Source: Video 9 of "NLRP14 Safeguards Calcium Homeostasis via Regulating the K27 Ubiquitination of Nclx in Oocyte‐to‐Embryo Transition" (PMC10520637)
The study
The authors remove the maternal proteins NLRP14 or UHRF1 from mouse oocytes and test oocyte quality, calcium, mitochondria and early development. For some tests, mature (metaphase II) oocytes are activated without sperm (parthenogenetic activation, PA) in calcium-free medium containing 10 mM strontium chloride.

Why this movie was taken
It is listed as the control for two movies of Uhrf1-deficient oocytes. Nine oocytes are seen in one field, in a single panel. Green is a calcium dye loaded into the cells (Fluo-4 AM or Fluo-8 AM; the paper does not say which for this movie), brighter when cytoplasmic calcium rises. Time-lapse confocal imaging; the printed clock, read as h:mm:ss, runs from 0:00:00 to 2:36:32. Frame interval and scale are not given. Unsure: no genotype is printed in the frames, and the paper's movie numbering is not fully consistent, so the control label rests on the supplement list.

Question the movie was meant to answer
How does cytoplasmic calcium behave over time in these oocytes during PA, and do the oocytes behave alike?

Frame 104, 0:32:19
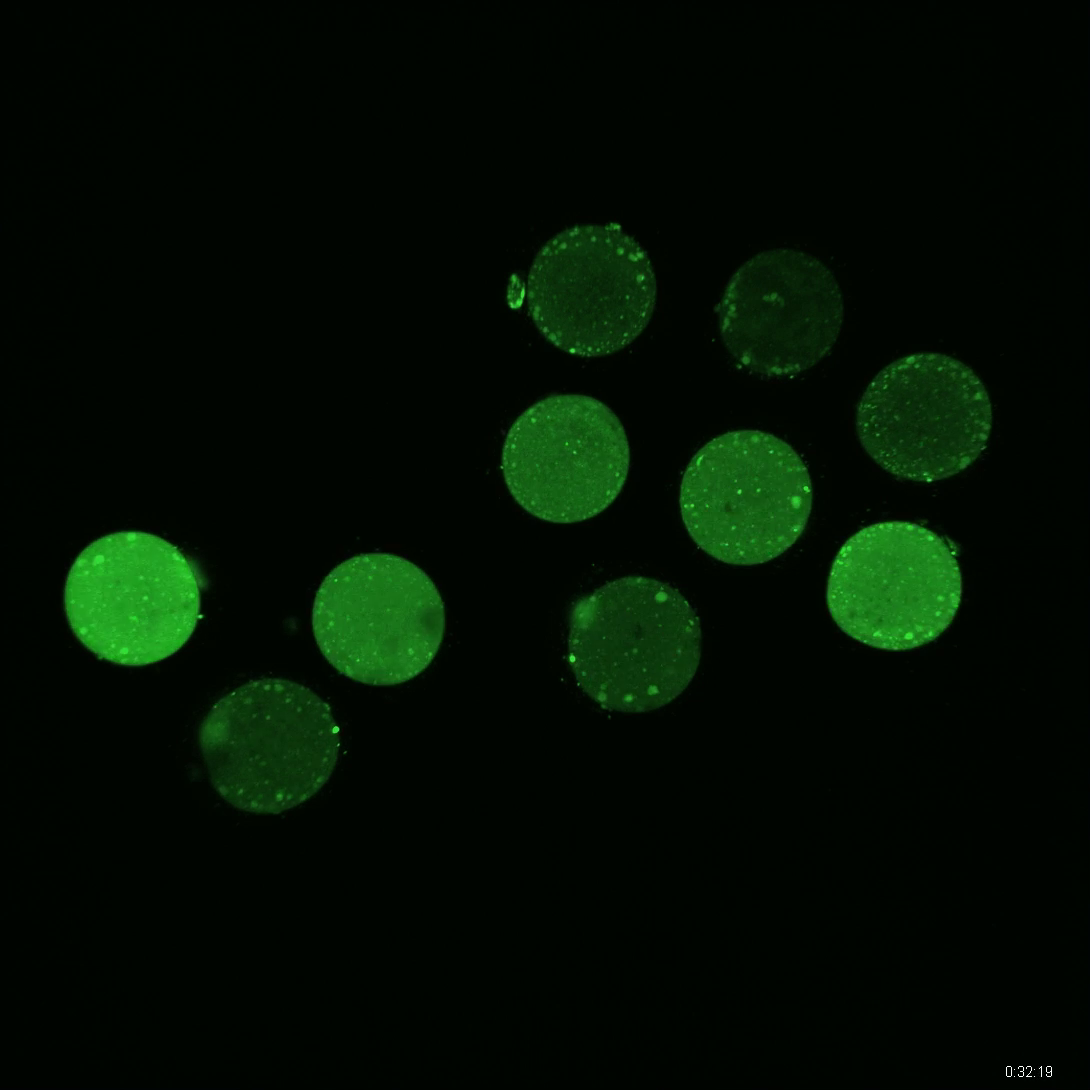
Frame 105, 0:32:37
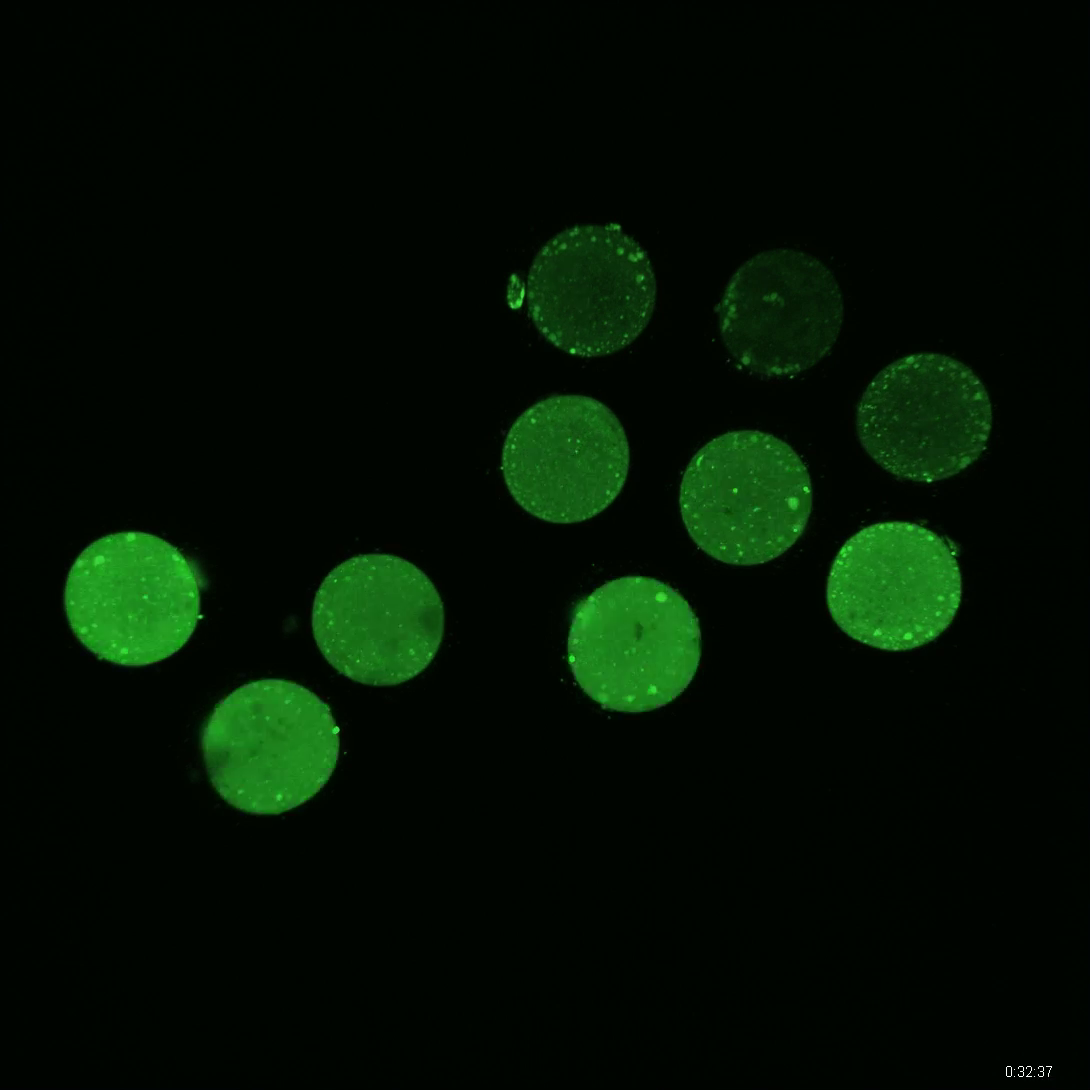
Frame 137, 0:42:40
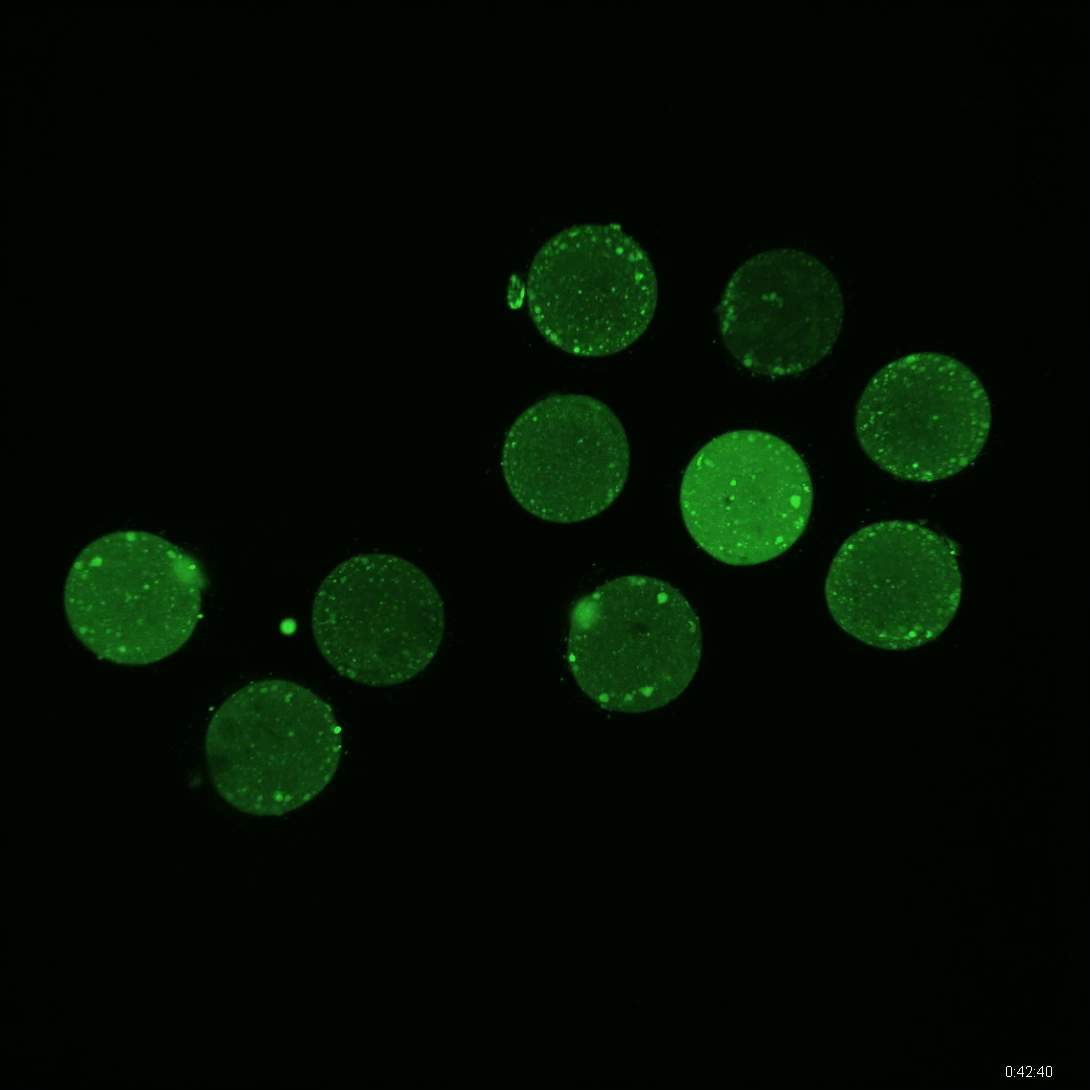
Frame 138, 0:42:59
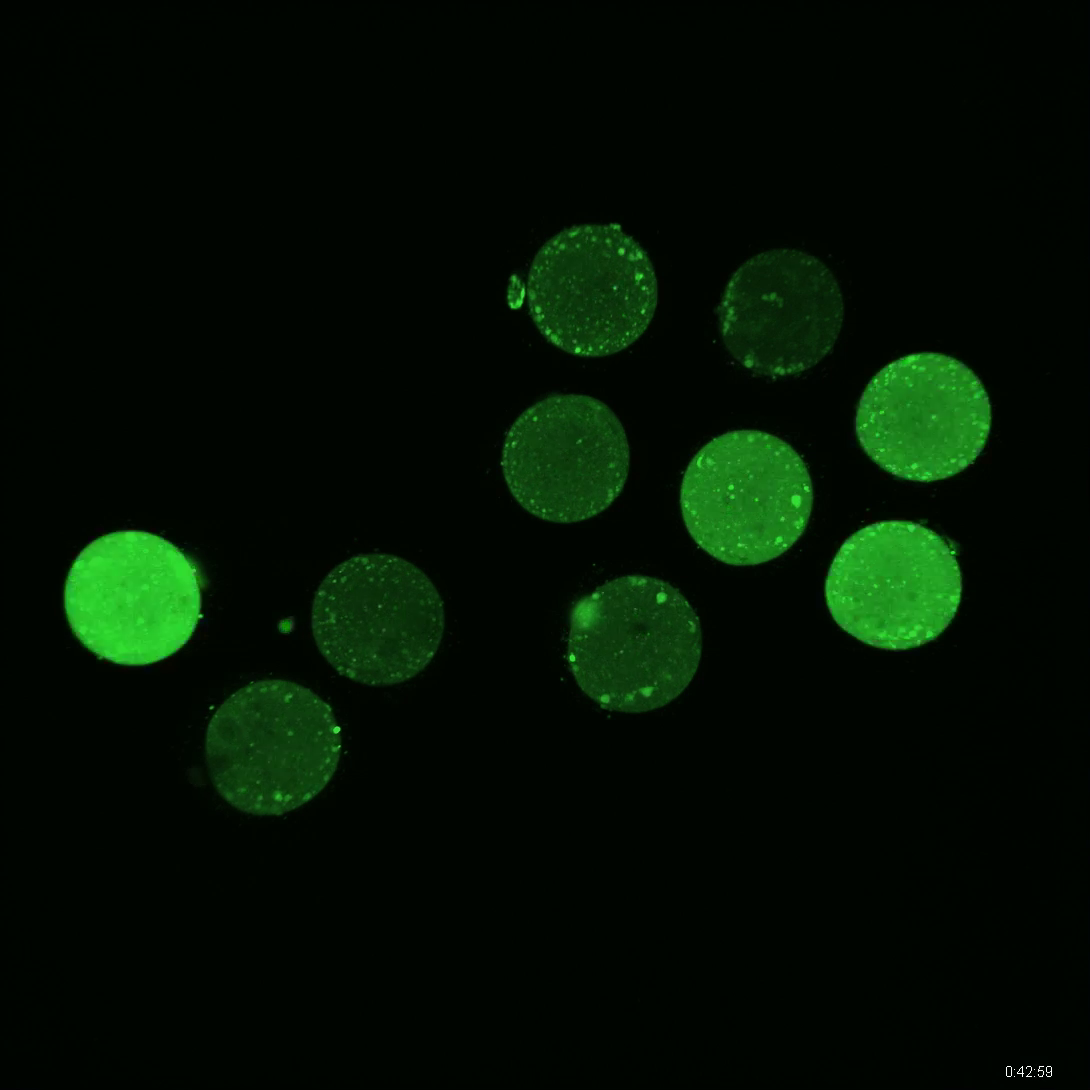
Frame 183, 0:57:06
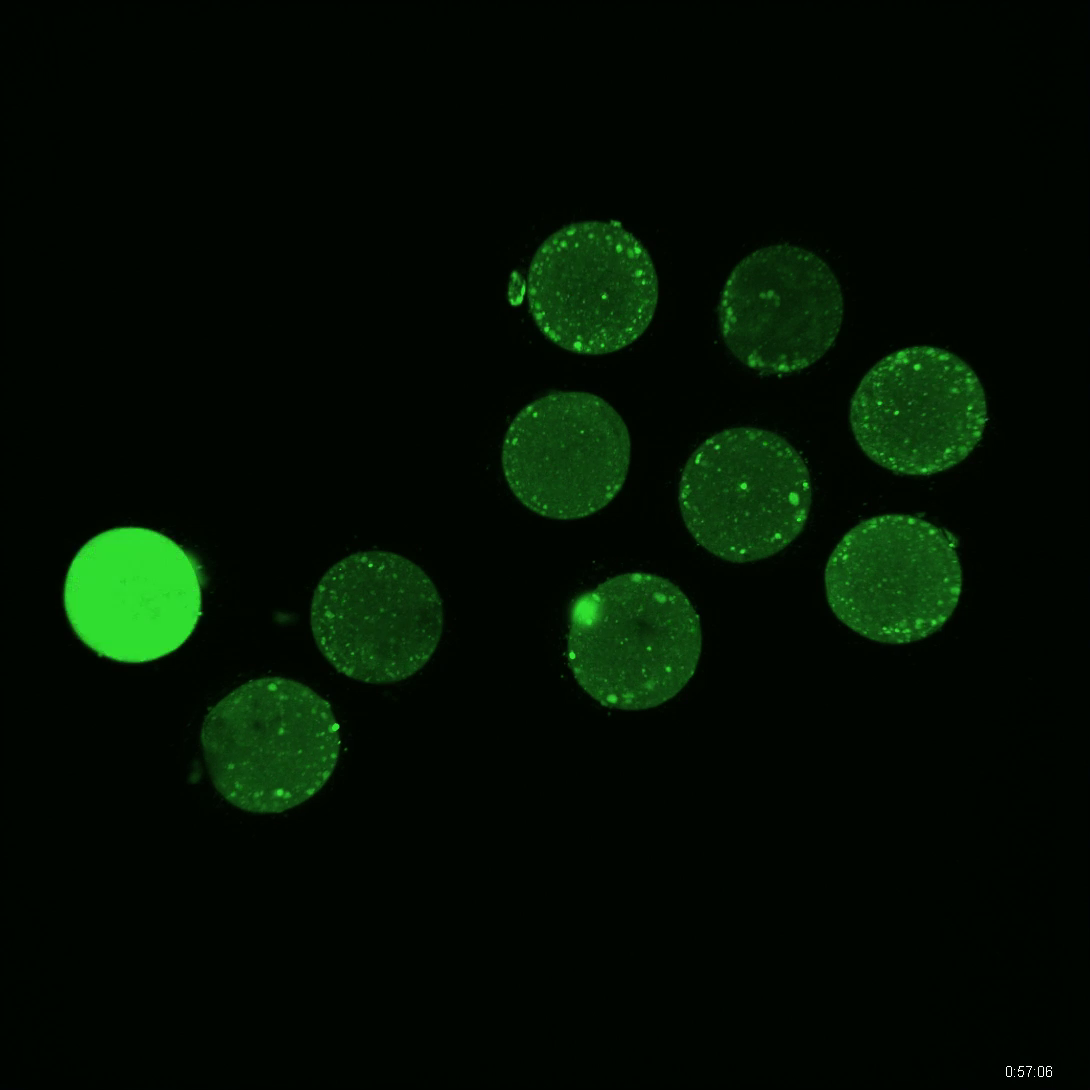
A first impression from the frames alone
Two distant oocytes fire almost together in five successive rounds, although their pause grows from 11 to 38 minutes. The lower outer-edge oocyte starts transients at 0:31:41, 0:42:59, 0:57:24, 1:18:44 and 1:57:00. The lowest starts at 0:32:37, 0:43:36, 0:57:24, about 1:20:18 and 1:58:16. No round differs by more than about 1.6 minutes, and neither cell fires in between. The sheets show both bright at 0:32:37, 0:44:33, 0:58:02 and 1:20:18. My notes called such coincidences chance and timing cell-autonomous, judging each round alone; five matched rounds weaken that. Two explanations remain: the cells have nearly identical internal clocks started by the same strontium exposure, or something shared (temperature, medium movement, illumination, a diffusible factor) nudges cells near threshold. Their first transients began several minutes apart (before about 0:17 and by 0:21:39), so they converged later, which slightly favours a shared cue or a clock set by elapsed time in strontium.

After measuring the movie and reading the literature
Two distant eggs pulse together, possibly by chance
Two of nine pulsing mouse eggs, far apart in one dish, gave calcium pulses within two minutes of each other five times running, and similar independent pacing is enough to explain it, although a weak shared influence is not ruled out.

What cannot be tested comes first: this movie has no separate wells, no temperature record and no intervention, so the cause of matched timing is inferred. Several tests are borderline or disagree.

Strontium makes mouse eggs release calcium in repeated pulses. The first reader noticed two distant eggs pulsing together five times while their pauses lengthened more than threefold.

The pixels support this, for 1 of 36 pairs. Among nine oscillating eggs, the lower outer-edge egg fires at 31.7, 43.0, 57.4, 78.7 and 117.0 min, the lowest at 32.6, 43.6, 57.4, 80.6 and 118.3 min, with none missed between. The largest lag is 1.9 min, not 1.6. The eggs lie 4.4 diameters apart.

Their first pulses began six minutes apart, but both ended near 27 min. Such shared endings are not unusually common here. From there the two ran through almost equal pauses. With timing noise of 3-5%, two unconnected eggs with matching clocks keep all five lags within two minutes in 27-54% of simulations.

How surprising is one such pair? Sliding whole trains in time gives a match in 12-25% of trials, and a varied-clock model in 6-28%. Eggs in different dishes, which cannot interact, match in 4 of 223 pairs. Against this, surrogates that redraw each egg's noise give under 1%, and comparing this movie with other dishes gives about 10%, or 5% with a tighter tolerance. Same-dish pairs match somewhat more often, 5 of 102, but not significantly (p 0.15).

A shared cue is possible but poorly supported. Same-frame onsets are in excess in Video 9 (p 0.03, uncorrected) and borderline in Video 10, with no excess in Video 11. Video 10 also has extra runs of three or more (p 0.03-0.05). Yet long-rested eggs stayed silent at rounds 4 and 5, and matching does not depend on distance. The image is steady at rounds 1-4; at round 5 background and sharpness shift slightly.

Fig. 6D 'control #2' matches the lowest egg in all six peaks. 'Control #1' resembles another egg but has one extra peak near 98 min, and may come from elsewhere. Figs 4, 7C and S5 show single cells. No passage found mentions pairing. The nearest opened paper, PMC7429721, uses the same protocol.

Conclusion: a real coincidence in one pair, best read as two similar independent clocks (about 70%). Low interest.

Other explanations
Shared cue (temperature, medium movement, light, diffusible factor), about 18%. For: cells 3, 6 and 7 rise in the same frame 138, and cells 3 and 6 are near-simultaneous at 78 and 117 min; same-frame coincidences are 9 against 4.4 in Video 9 (p 0.03, uncorrected) and 22 against 15.2 in Video 10 (p 0.056); Video 10 is also borderline at 1.0 and 1.7 min (p 0.055, 0.069) and in runs of 3 or more (p 0.03-0.05). At round 1, cells 3, 8 and 9 also fired within 2 min, at round 2 cells 3, 5 and 7. Against: wider windows in Video 9 show no excess (p 0.10-0.35), Video 11 none (p 0.22-0.90); at round 4 cells 4, 5, 7 and 9, rested 19-32 min, stayed silent, as did cells 1, 4, 8 and 9, rested 32-69 min, at round 5; cell 7 was near cell 6 for three rounds, then did not fire at round 4. Coupling specific to this pair, about 4%: pairs 7-10 and 8-10 are closer and less well matched; no dependence on distance. Clock set only by time in strontium, about 5%: predicts agreement among most cells, but last intervals range from 11 to 54 min. Video artefact, about 3%: clean single-cell transients argue against it; see round 5 above.

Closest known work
Nearest: PMC7429721 (opened, passages): same 10 mM SrCl2 in Ca-free CZB, resting intervals of 10-20 min; the keyword search found no timing between oocytes. PMC7846092 (opened, passages): strontium in mouse eggs, with some eggs showing long initial rises. PMC7652752 (opened, passages): 'synchronous' means cytoplasm with mitochondria in one oocyte. PMC10754276 (opened, passages): spike intervals by stimulus. PMC12373179 (opened, passages): HEK cells each spike at their own average pace with random timing. What is left as new is only one pair of oocytes matched for five rounds, which chance can produce.

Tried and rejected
Own-slowing parametric surrogates (p 0.004-0.009; log-linear fits leave residuals of 0.38 log units against 0.05 local noise): reported as evidence against, not used as the main test. Jitter tests: 1 of 12 movie-window combinations below 0.05, three more at 0.055-0.069. Distance dependence: none in 3 of 3 movies. Clustering of first-transient endings: none (p 0.67-0.97, eight cells). The 2 min tolerance was chosen after seeing the 1.88 min lag; the scan from 1.5 to 3.0 min is in a check. Video 3's all-cell rise is a clock gap.

